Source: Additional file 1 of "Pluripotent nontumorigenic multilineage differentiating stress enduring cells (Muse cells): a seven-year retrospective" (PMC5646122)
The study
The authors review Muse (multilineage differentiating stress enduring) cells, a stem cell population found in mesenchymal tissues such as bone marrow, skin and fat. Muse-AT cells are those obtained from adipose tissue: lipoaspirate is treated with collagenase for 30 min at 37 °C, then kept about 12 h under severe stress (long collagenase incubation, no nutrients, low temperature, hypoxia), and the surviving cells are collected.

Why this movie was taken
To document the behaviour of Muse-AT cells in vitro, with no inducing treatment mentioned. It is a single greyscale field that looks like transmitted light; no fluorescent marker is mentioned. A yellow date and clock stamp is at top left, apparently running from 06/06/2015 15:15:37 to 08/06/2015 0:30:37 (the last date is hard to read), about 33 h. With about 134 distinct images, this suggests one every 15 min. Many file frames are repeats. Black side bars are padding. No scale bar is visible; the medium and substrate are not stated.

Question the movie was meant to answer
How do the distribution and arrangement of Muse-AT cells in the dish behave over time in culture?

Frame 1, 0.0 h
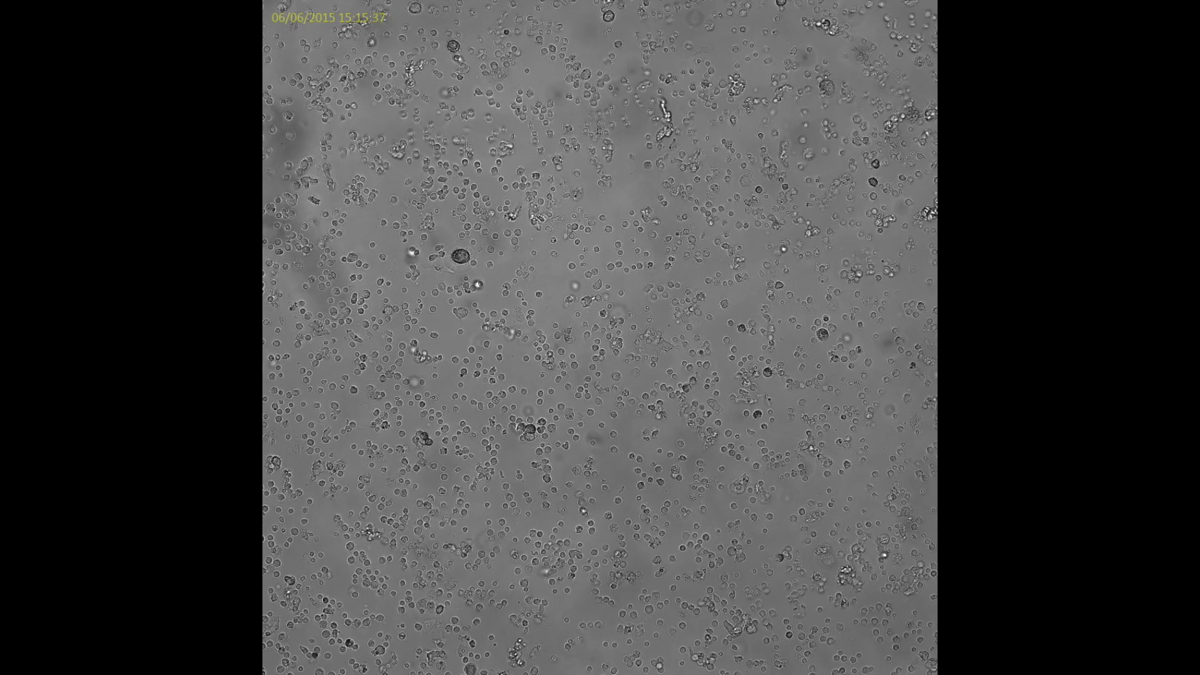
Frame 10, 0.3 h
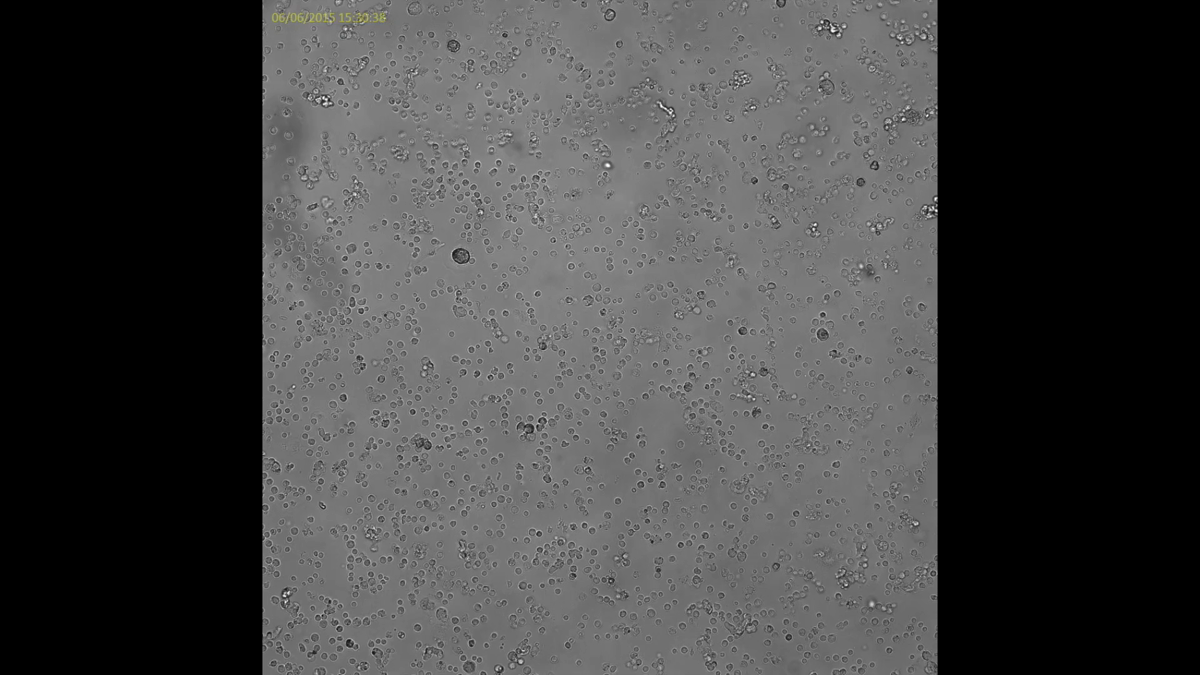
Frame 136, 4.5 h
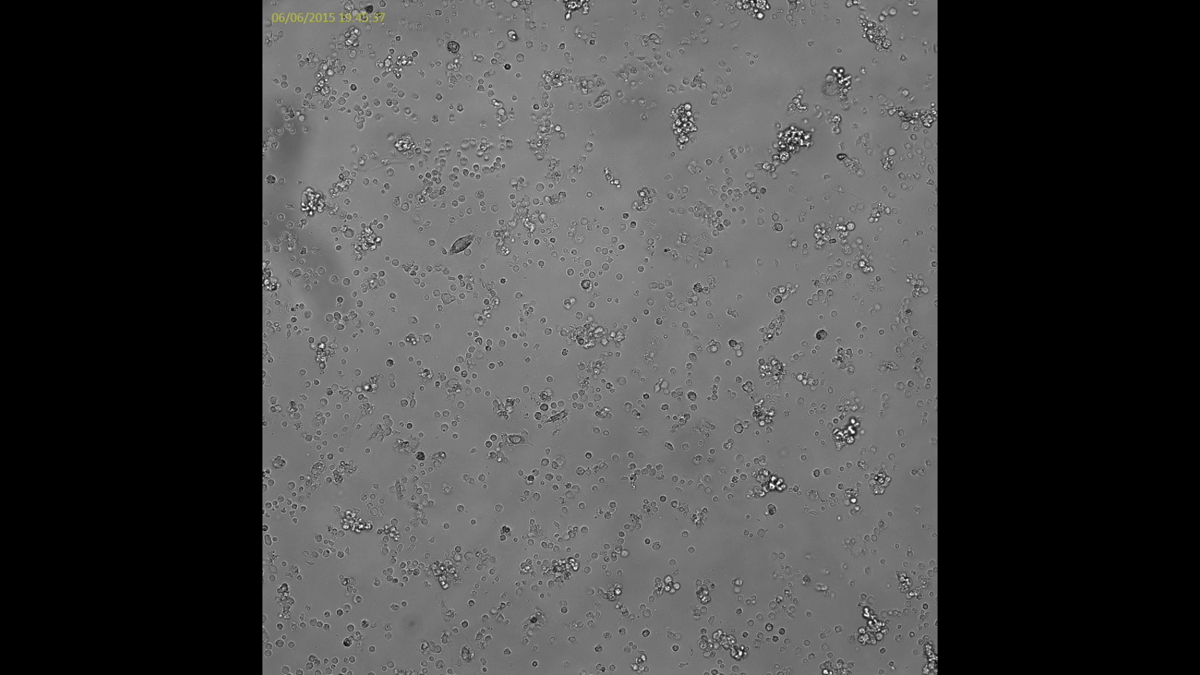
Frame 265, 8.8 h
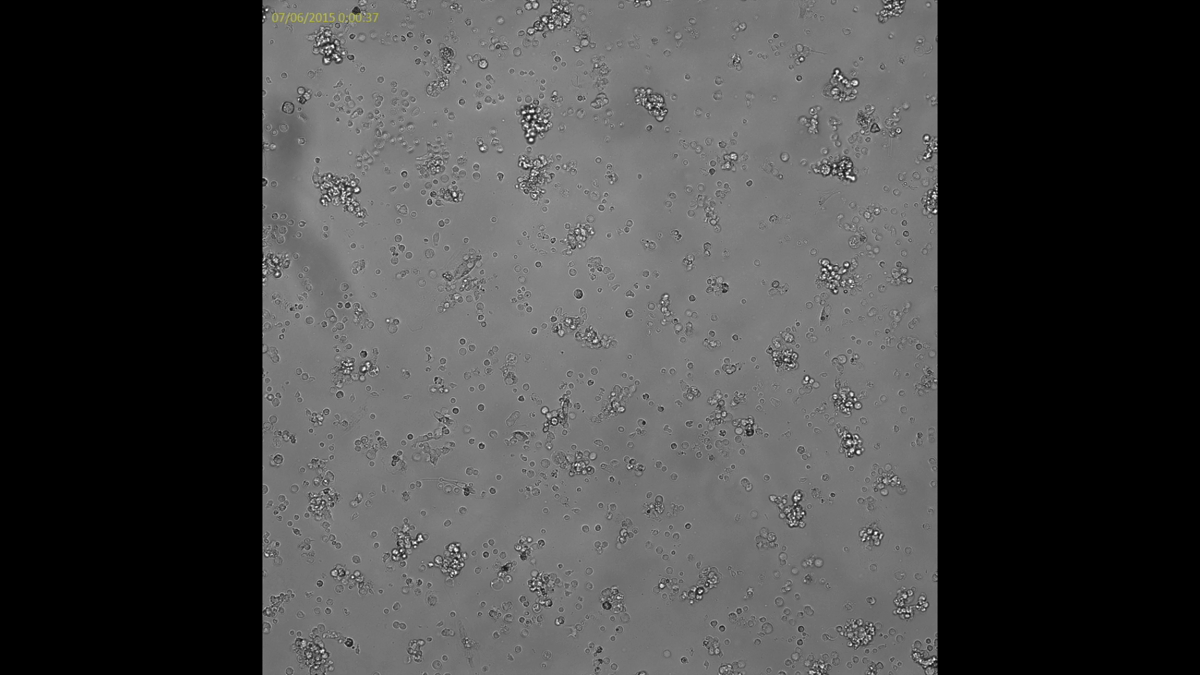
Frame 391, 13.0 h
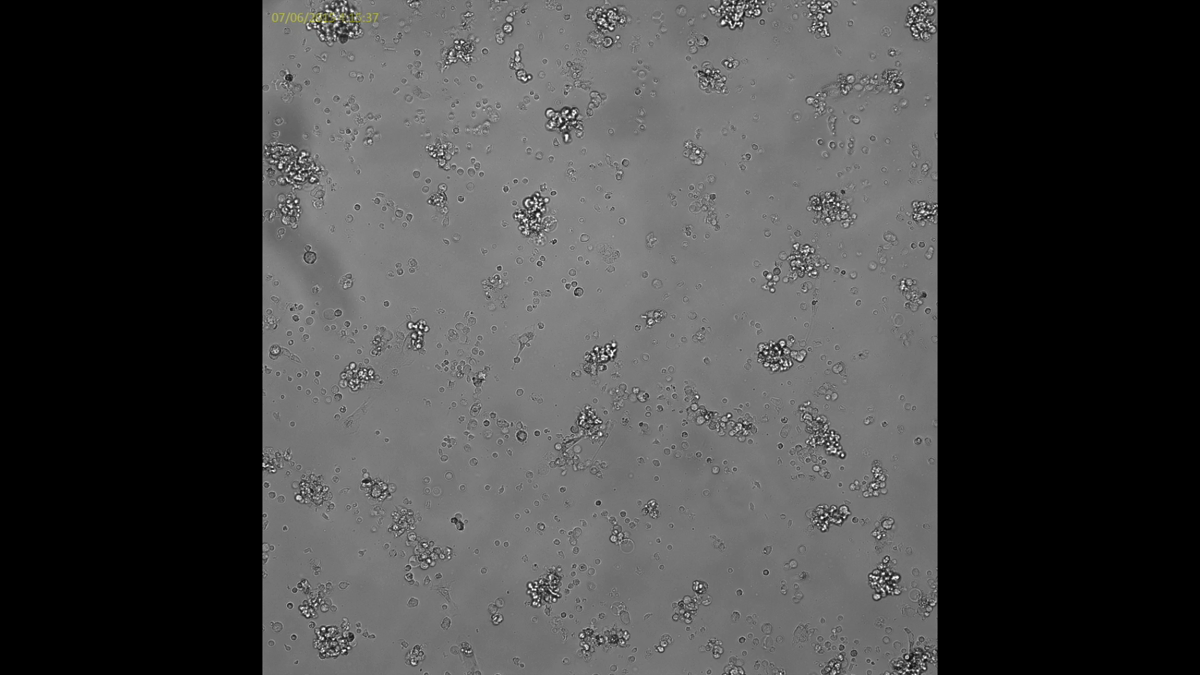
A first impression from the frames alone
One attached cell seems to found a cluster, which then travels one way for about 6 h. Seen: a single large round granular cell (0-1.9 h) becomes oval (2.8 h), spindle-shaped (4.5 h), then long and pale (6.6-7.6 h). Small bodies collect on it (7.6-9.5 h). From about 9.5 h the group moves across the ground in nearly one direction, ends as a small bright knot (13.0-14.2 h) and reaches a neighbouring mass by 15.2-15.3 h. Later, larger clusters mostly reverse. Inference: a cluster with one driver may travel persistently, while fusion brings several drivers into opposition. Coarsening would then stall the clusters' own movement. The notes treat these events separately and do not link driver number to persistence.

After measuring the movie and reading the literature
One crawling cell seems to carry a cluster
In a dish of cells from human fat, one flattened cell becomes covered with small round cells and the group then moves about 5.5 hours in roughly one direction into a larger clump; this was followed from start to finish for one cluster only.

What fails comes first. The idea that fusion sets drivers against each other and stalls clusters needs driver and fusion counts, and these cannot be had: the cells are hidden. The proxy, cluster area, came out against it. Without the focal cluster, 72 tracks show no loss of straightness with area (rho 0.17, p=0.16) and slightly larger net displacement (rho 0.36, p=0.002). Large clusters do not reverse more often than small ones. In the one fusion followed, the mass continued down-left for five hours with net/path 0.92, at about 12 instead of 20 px/h. It slowed without turning, though opposite thin fronts at 19.25-19.75 h suggest some opposed pulling.

What holds is one case. A large dark round cell puts out a rim by 2 h, is a spindle by 4.5 h and a long cell by 6-7 h, and small bodies cover it by 9-10 h. A faint front lies down-left of it from 7.75 h. The cluster follows that front for six hours with a lead of 64 +/- 6 px (n=15 images). The front was marked by eye and an automatic test for it was inconclusive. From 9.5 to 15 h the cluster moves 110 px; net/path is 0.95-0.96 on hourly steps but 0.70 on 15-min steps.

With one tracker for all, 3-h displacements of 57-69 px at ratios of 0.93-1.00 are matched by 3 of 369 other windows, all from one object. That object is a single round cell which drifts straight for 81 px with no visible front. It shows that straight travel alone does not prove a crawling driver. The stage did not drift and a neighbouring clump moved only 5 px, but that clump may be anchored. Carriage by an attached crawling cell remains the best account, at about 80%, because front and cluster advance together.

How common is it? Among 12 dark patches screened at 0.75 h, no second complete case was seen by 9.5 h. Of 16 other randomly drawn tracks, 6 show processes touching the cluster, 3 are unclear and 7 show none. So no general rule for Muse-AT clusters follows.

The review and its origin paper report clustering, and the passages read describe floating cells on non-adherent plastic; Figs 1-3 show no live path. Attached Muse-AT aggregates were described earlier. The nearest behaviour found is Dictyostelium carrying beads. A sparse membrane dye on attached cells would test founding and count drivers.

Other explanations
1. Flow, tilt or stage drift: stage drift excluded (0.1 px). Whole-field flow is opposed by a neighbour clump that moved 5 px net, but that clump may be anchored, and a single round cell elsewhere moved 81 px straight without a visible front, so passive or unseen motion of loose cells is possible in this dish. About 5% for the focal cluster.
2. Pull by the mass it joins, or by another spread cell there: the path ends at that mass and a second spread cell lies there from about 11.5 to 16 h. Against: the front points down-left from 7.75 h with a constant lead, and the mass itself continued down-left. About 15% as main cause.
3. Small cells move the group themselves by adhesion and rounding: a similar adjacent clump did not travel, one comparison only. About 5% as sole cause.
4. Two or more spread cells under the group: not excluded, about 25%; compatible with carriage.
5. Extreme of a range: other clusters travel straight at lower speed (5 other tracks have a 3-h window with net >=40 px and ratio >=0.9, apart from the single round cell). The focal case is best seen as the fast end of that range.

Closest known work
Nearest opened: PMC6364505 (passages). Same: an adherent crawling cell picks up stuck cargo, carries it, and cargo ends in clusters. Differs: Dictyostelium and mostly beads; here a fibroblast-like human cell and other cells as cargo. What is left as new: one example, in a published Muse-AT movie, of a cluster that starts on a spread cell and travels with it.
PMC5442729 (opened, passages): origin of the video; clustering only. PMC3673968 (opened, passages): Muse-AT cells form floating spheres or attached aggregates; no movement found in the passages. By abstract opening only: PMC7787963 (fibroblast motility and aggregation on low-attachment plates), PMC9617469 (adhesion, migration and contraction in mesenchymal condensation), PMC12839793 (fibroblasts promote tumour spheroids); none describes a tracked carrier cell in what was shown.

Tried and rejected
Automatic tracking of the focal cell from 0 h jumped to neighbours; replaced by hand seeds with local refinement, later checked with the general tracker over 10.5-14.75 h. The kymograph shows the cluster but not the front; the moving-frame average gave a weak, confounded step near 55-60 px and is not used. The 5-h population comparison mixes hand-seeded focal positions with automatic tracks; the 3-h same-tracker comparison replaces it. A second spindle (x~525, y~370) wandered from about 11 h with few passengers and met a cluster by 20-25 h. Search for other founders among dark patches found no second full case. Fusion and driver counts were not possible. Ten searches: no returned title or opening described a stromal cell carrying a cluster, which is a limited search.

